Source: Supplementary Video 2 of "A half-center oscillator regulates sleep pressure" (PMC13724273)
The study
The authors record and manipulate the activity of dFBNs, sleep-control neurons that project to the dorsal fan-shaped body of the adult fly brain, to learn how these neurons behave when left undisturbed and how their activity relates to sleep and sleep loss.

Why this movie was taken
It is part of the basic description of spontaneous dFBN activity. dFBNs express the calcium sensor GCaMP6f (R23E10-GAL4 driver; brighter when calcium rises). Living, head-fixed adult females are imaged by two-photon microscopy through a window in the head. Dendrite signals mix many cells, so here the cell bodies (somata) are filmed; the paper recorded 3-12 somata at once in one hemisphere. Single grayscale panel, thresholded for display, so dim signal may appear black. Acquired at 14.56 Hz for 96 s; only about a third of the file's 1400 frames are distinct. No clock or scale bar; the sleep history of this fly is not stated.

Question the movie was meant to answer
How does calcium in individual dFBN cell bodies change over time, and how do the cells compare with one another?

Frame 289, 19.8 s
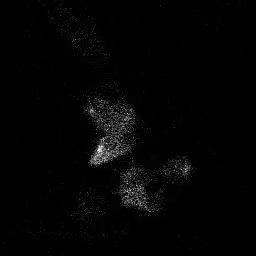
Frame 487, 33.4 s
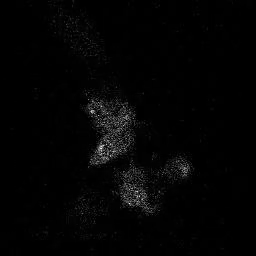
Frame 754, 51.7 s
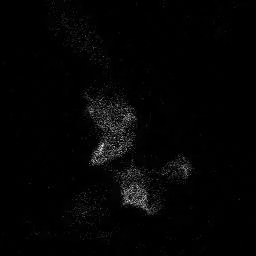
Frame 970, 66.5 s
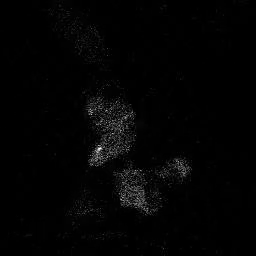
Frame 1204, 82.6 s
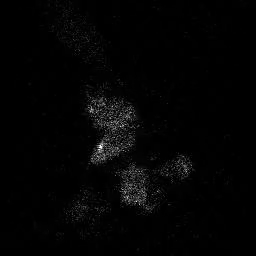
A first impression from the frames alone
Large rare events have a sharp peak and a tail of several seconds, unlike the short transients of other cells. Seen: three cells each give one large event that loses half its rise in about a second, then stays raised for about six to ten seconds. The upper and compact cells return without such a tail after most of their rises. All cells carry the same sensor, so sensor unbinding alone does not readily explain two decay shapes. Inference: the tail may be a depolarized plateau with sparse firing, calcium release from stores, or slower clearance after a larger load. The event may be a distinct firing mode, or simply a bigger burst.

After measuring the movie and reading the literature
Some sleep-neuron calcium bursts fade in two stages
In one fly, three sleep-control neurons each gave one large calcium burst that halved within about a second but stayed partly raised for 6 to 12 seconds, whereas the large bursts of a neighbouring neuron were mostly over within about two seconds; why is not known.

The tests that would name the cause, voltage recording and blocking calcium stores, cannot be run on this movie, and no cell repeats its large tailed event. What follows is therefore about shape, in three cells of one fly.

Three sleep-control neurons each give one large calcium event, peaking at 14.2 s (wedge), 36.5 s (the wedge's upper right part, a separate cell, here 'mid') and 83.5 s (the cell above the compact soma). All three halve in 0.6-1.0 s, yet 17%, 36% and 23% of the peak is left at 3-5 s, and they fall below 10% only after 5.8, 12.2 and 6.6 s. The tail lies on the same soma as the peak, appears in every half of each soma, exceeds all other windows of its trace, and survives removing the other regions' signals.

The comparison cell is less clean than the first reader thought. Three of four compact bursts are below 10% within 1.2-2.3 s, including one of the same relative size as the mid event (0.77 against 0.79). But its smallest burst, a double one at 37.7/38.6 s, takes 5.2 s. That remainder exceeds all 102 control windows, and does so after the neighbouring flank is removed, though not in the part farthest from it. One isolated upper rise also leaves about 14%, another none. Bursts may therefore lie on a continuum; a separate 'mode' is not established. Peak size alone does not set the tail, but upper's residual does rise with size (r = 0.72).

Why does calcium stay up? Sensor unbinding is too fast. In mid the shoulder is flat for 7.5 s and then falls, and a stepped plateau beats passive decay by 22 BIC units. Continued influx, from firing or depolarization, or store release fits that. In the cell above, the preference is 6 units. In the wedge a plain steady decline fits as well, so slow clearance or falling background activity suffices. A clear plateau is thus 1 of 3. I put continued influx from electrical activity at 40% overall.

The paper reports mixed firing patterns in these neurons and fits a sensor response of only 2 s. The passages and both supplements I opened do not describe these tails; the figures that plot somatic traces could not be opened. Sustained UP states are known in a partner cell type. The remaining new item is a 6-12 s second stage after single large bursts: real, modest, and checkable in the authors' 131-cell dataset.

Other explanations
1. Slow extrusion or buffering after a larger load, about 25%. For: wedge's steady decline and upper's residual growing with size (r = 0.72). Against: mid's flat shoulder; compact's smallest burst having its longest return. Absolute load unknown (display threshold, unequal expression).
2. Store release or store-operated entry, about 15%. For: a held elevation fits; GCaMP6f in ATP-stimulated HEK cells falls with a half-time of 9.4 s. Against: no test here.
3. Stable cell differences (buffers, pumps, sensor level, cell type), about 13%. For: the three large tails are all in different cells from the untailed large bursts. Against: compact seems to give both kinds, though its tailed burst is small, double-peaked, stronger towards the flank and simultaneous with mid's shoulder.
4. Artefact, about 5%. Drift and shared signal are countered by null windows and regression; mid's PEAK may include upper's coincident peak, which would change its tail fraction but not the tail's existence. Axial focus was not directly measurable. Wedge clipping slightly overstates its tail fraction.
5. Sensor unbinding alone, below 2%: same sensor decays with 0.4-0.9 s constants in compact.

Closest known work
Nearest: PMC13724273 (opened), same cells and movie. Same: heterogeneous firing and sustained UP states under calcium transients of rhythmic dFBNs. Left as new: a 6-12 s second stage after single large bursts in cells without a slow rhythm in this clip.
PMC5779612 (opened, passages): persistent UP-state firing at 16.9 Hz in helicon cells, the partners of dFBNs; same kind of sustained activity, different cells, voltage not calcium.
PMC3969244 (opened, passages): dFBN excitability varies between cells (57/80 excitable); no spontaneous calcium shapes in the passages read.
PMC5138832 (opened, passages): slow GCaMP6f decay (9.4 s half-time) after ATP in HEK cells; not neurons.
PMC9521806 (opened, passages): R23E10 cells with a cAMP sensor; no spontaneous calcium decay.
PMC10705278 (not opened, abstract only): calcium spikes in another central-complex class.

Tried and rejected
Drift, clipping, shared signal and neighbour overlap as full causes. My earlier statement that a plateau beats two exponentials in all three cells rested on a constrained baseline; with free baselines it fails for wedge. My earlier statement that tail and cell identity are completely confounded was too strong, given the compact double burst. Tail length against peak size: 3 events, the smallest has the longest tail; too few to test scaling. Dim lower-left cell: too noisy. Bursts inside tails: none above noise. Dendrite movie: too coarse. The first null for the compact double burst returned no valid value because of empty windows and was rerun.

